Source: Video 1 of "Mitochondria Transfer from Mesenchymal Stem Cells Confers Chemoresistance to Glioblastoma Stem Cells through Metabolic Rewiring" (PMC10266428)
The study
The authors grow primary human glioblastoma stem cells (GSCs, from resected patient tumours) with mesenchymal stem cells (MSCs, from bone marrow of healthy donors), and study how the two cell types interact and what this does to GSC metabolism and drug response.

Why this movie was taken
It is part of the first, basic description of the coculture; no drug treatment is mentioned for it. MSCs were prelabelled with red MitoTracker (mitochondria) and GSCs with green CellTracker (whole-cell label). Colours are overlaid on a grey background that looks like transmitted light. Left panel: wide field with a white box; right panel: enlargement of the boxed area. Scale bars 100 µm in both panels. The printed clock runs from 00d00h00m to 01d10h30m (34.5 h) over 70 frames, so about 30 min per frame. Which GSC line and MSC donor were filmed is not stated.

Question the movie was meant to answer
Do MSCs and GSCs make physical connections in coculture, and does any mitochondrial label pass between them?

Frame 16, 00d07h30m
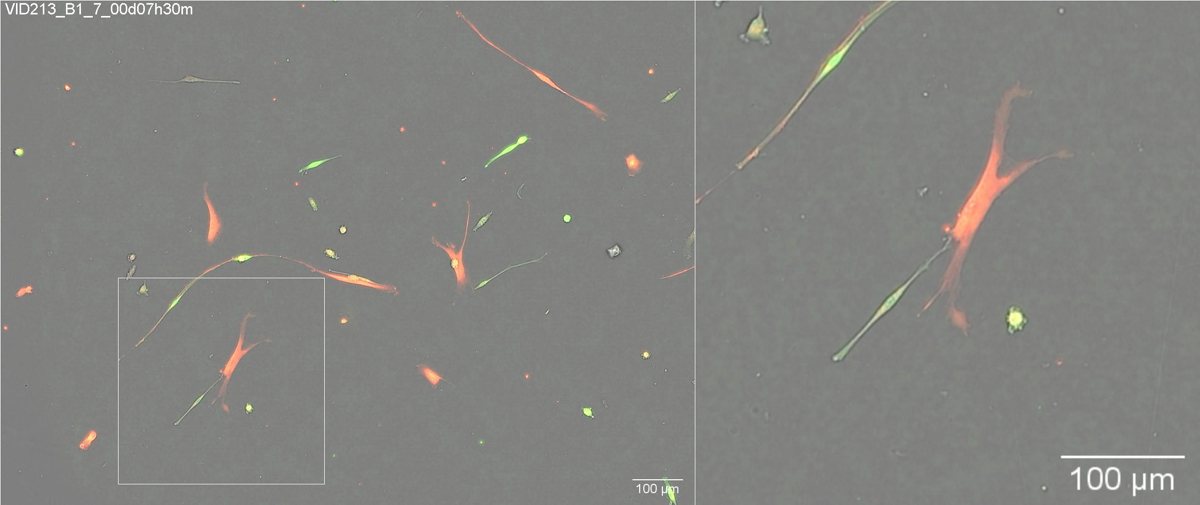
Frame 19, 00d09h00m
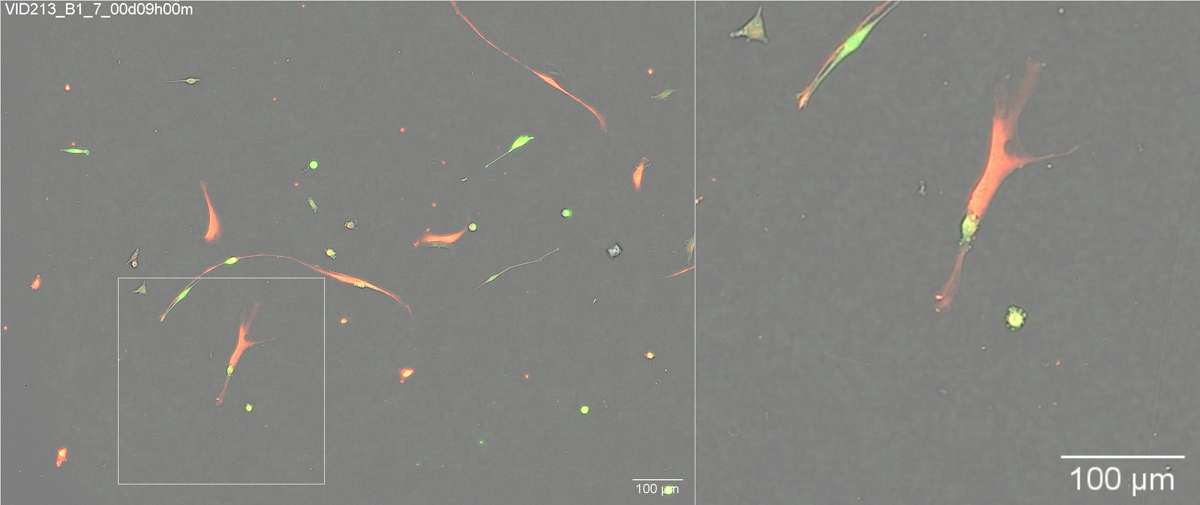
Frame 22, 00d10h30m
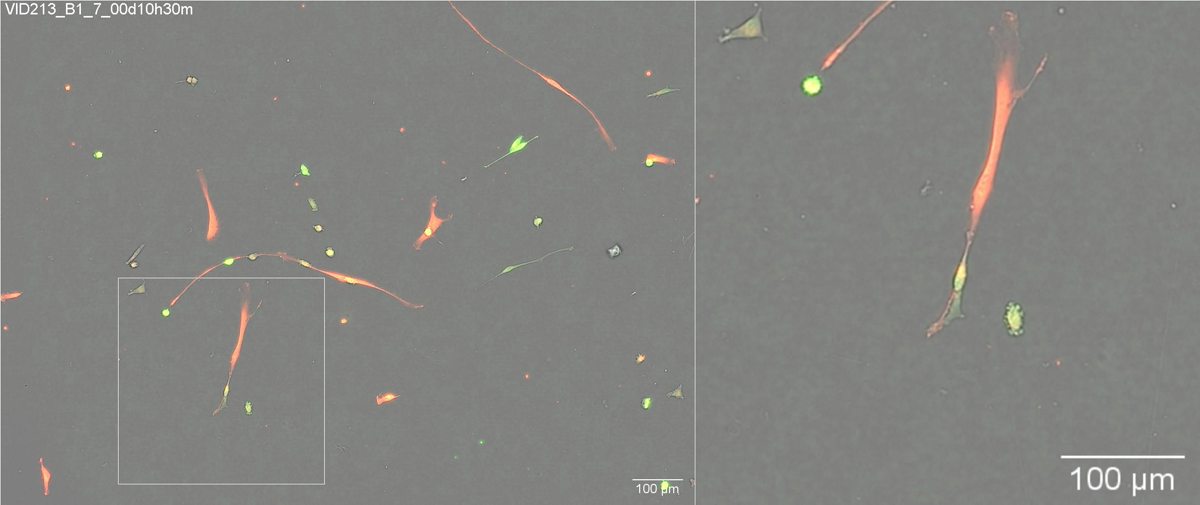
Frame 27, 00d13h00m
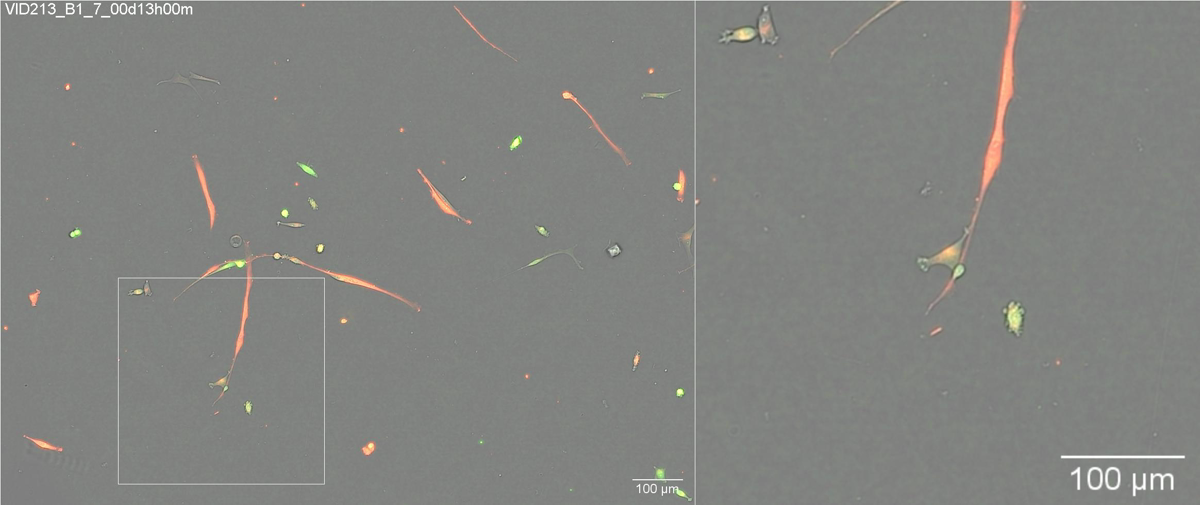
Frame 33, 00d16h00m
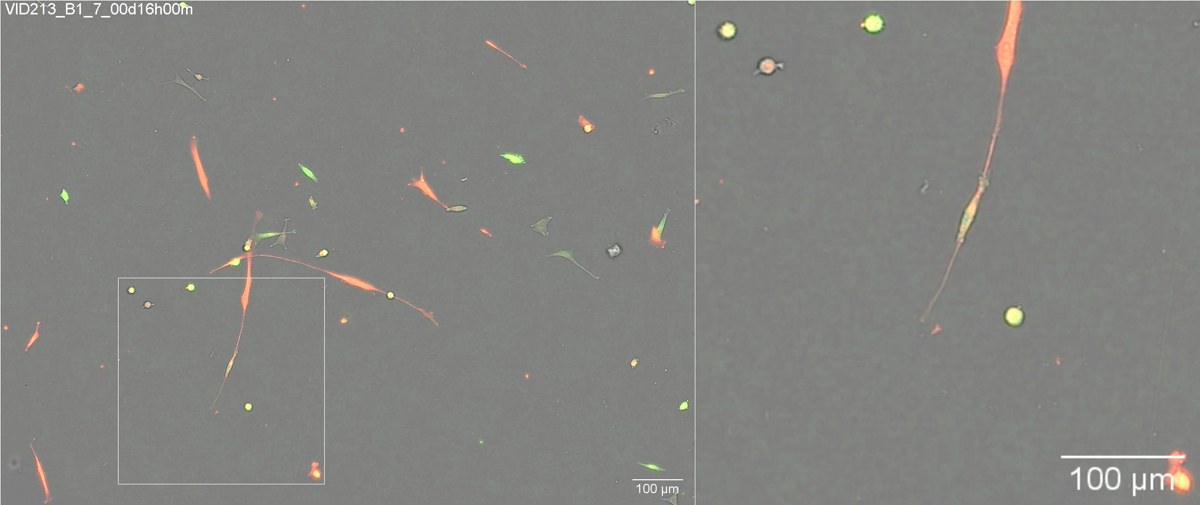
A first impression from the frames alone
Two bodies with different labels become one mixed-label GSC as its MitoTracker rises. Frames: at 11h30m a MitoTracker-rich upper body and a CellTracker-rich lower body lie in series on the MSC process. At 12h30m to 13h00m the upper one is a fan and the lower a small compact body. By 13h30m to 14h30m only one cell is resolved, with mixed label, and it projects clear of the process. Earlier notes give a MitoTracker-to-CellTracker ratio of 0.5 to 0.65 before 09h00m and about 1.2 at 15h00m. My notes settled on lobes of one cell. An alternative is that the GSC merged with, or engulfed, a MitoTracker-rich piece of MSC cytoplasm. That would be bulk transfer without a nanotube. Lobes, a nucleus-thick region, overlap, or the smaller body slipping under the process all remain possible.

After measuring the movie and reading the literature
Tumour cell briefly looks dumbbell-shaped, probably no merger
In one event, a glioblastoma cell on a stem cell's tail looks like two bodies for about two hours and then one again; its dye totals fit a single cell changing shape better than fusion with another cell or swallowing a piece of the stem cell.

The decisive tests, membrane continuity, nucleus number and the origin of the MitoTracker, cannot be run on this file; what follows rests on one cell in one event.

A glioblastoma stem cell (GSC) crawls along the trailing process of a mesenchymal stem cell (MSC). The first reader saw two differently labelled bodies become one and asked whether the GSC merged with, or swallowed, a MitoTracker-rich piece of MSC.

The shapes are real: one body with a lamella (frame 22), two spindles in series (23-25), a fan above a compact body (26-27), one fan (28-29), then a cell swinging clear of the process.

The "different labels" are not. Both bodies contain CellTracker, given only to GSCs, in 4 of 4 frames measured. Total CellTracker varies by about 11% over frames 21-32 across the one-two-one sequence, though two-body frames are 8-12% higher. A lone GSC that divides nearby shows the measurement works: 15.8-18.5k becomes 7.6k and 7.2k. A joining or leaving cell should have been visible, and MSC cytoplasm should have lacked CellTracker. The MitoTracker-rich end was already present in the single body of frames 20-22, and MitoTracker does not jump at frames 26-30.

Evidence against one continuous cell must be stated. The waist is above the bare-process null in 3 of 4 frames, but not frame 24. Frame 25 shows two beaded tips meeting. The 7.1k/7.6k split in frame 23 equals two daughters, and real daughters nearby can overlap to look single. An incomplete or overlapping division is thus the main rival, about 12%. No rounding is seen just before frame 23, and no second body re-emerges by frame 38; a round cell at frame 39 came from above.

MitoTracker per CellTracker rises from 0.66-0.84 to about 1.7, against 0.75 to 0.98 in one isolated GSC. It rose largely while the cell lay on a MitoTracker-positive process, so timing and route are untested and small tail uptake is not excluded.

The likeliest account (about 78%) is hourglass deformation of one migrating GSC; movement of the nucleus is inferred. The source reports MSC mitochondria reaching GSCs and shows it in Fig. 1A-B, not this event; Figs S1-S2 do not show it. Hourglass deformation of glioma cells is known (PMC5293275). Glioma-MSC fusion is published but is not supported here. What is left is only the setting, an MSC process. The finding is ordinary.

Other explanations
1) Two GSC daughters or an incomplete division that regresses or overlaps (about 12%). For: conserves CT; split of 7.1k/7.6k matches daughters; beaded tips; control daughters overlap and look single in frames 46-47. Against: frames 20-22 show an elongated single body with no mitotic rounding just before frame 23; a split into two separate cells is not seen in frames 28-38.
2) A second, independent GSC joining or slipping under (about 3%). Against: no CT gain of a cell's worth at 23 and no loss at 28.
3) Engulfing or merging with an MT-rich MSC piece as the 'upper body' (about 3%). For: MT/CT rises about two-fold overall. Against: the upper body holds a third to a half of the CT, its MT spot predates it, no step at 26-30. Small hidden uptake is not excluded.
4) Process overlap or swelling gives false MT (about 4%). Against: the MT spot leaves the process with the cell in 27-31.
Display drift or bleaching explains part of the ratio rise (isolated GSC 0.75 to 0.98), not the shapes.

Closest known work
Nearest: PMC5293275 (opened in passages), a glioma migration model that cites experiments with dumbbell or 'hourglass' deformation of cell body and nucleus; same shape change, but in crowded brain tissue rather than on an MSC tail in culture.
PMC10266428 (source; text passages, Fig. 1, s02-s04 opened): same cells, MT gain in GSCs; does not describe this event.
PMC4358056 (opened in passages): MitoTracker MSC coculture with MDA-MB-231, transfer through protrusions, and a dye-leak control; no two-lobed event.
PMC6925905, PMC7377863, PMC12033374 (opened in passages): fusion of glioma cells or GSCs with MSCs; whole-cell hybrids, whereas here the MSC stays a separate cell.
PMC9926842 (not opened, search result only): MSC migrasomes, untested here.
Left as new: only that one GSC in one movie did this on an MSC process, which is a change of setting.

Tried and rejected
The first CT mask lost the upper lobe in frame 25, failed in frame 18 and merged with MSC soma in frames 6-8 and 19; those values were discarded. Row-profile process subtraction of MT swings with its flanks (-11k at frame 19, 8k at 29), so it cannot size a step. Whole-field small-object MT/CT was too mixed to use as a control. A check totals for frames 28-29 clip the fan and were replaced by a check. A reappearing second body was suspected at frame 39 but that cell is visible above beforehand. Flow of CT between lobes was first read as evidence; control daughters scatter 4.3-9.0k, so it is now only suggestive.

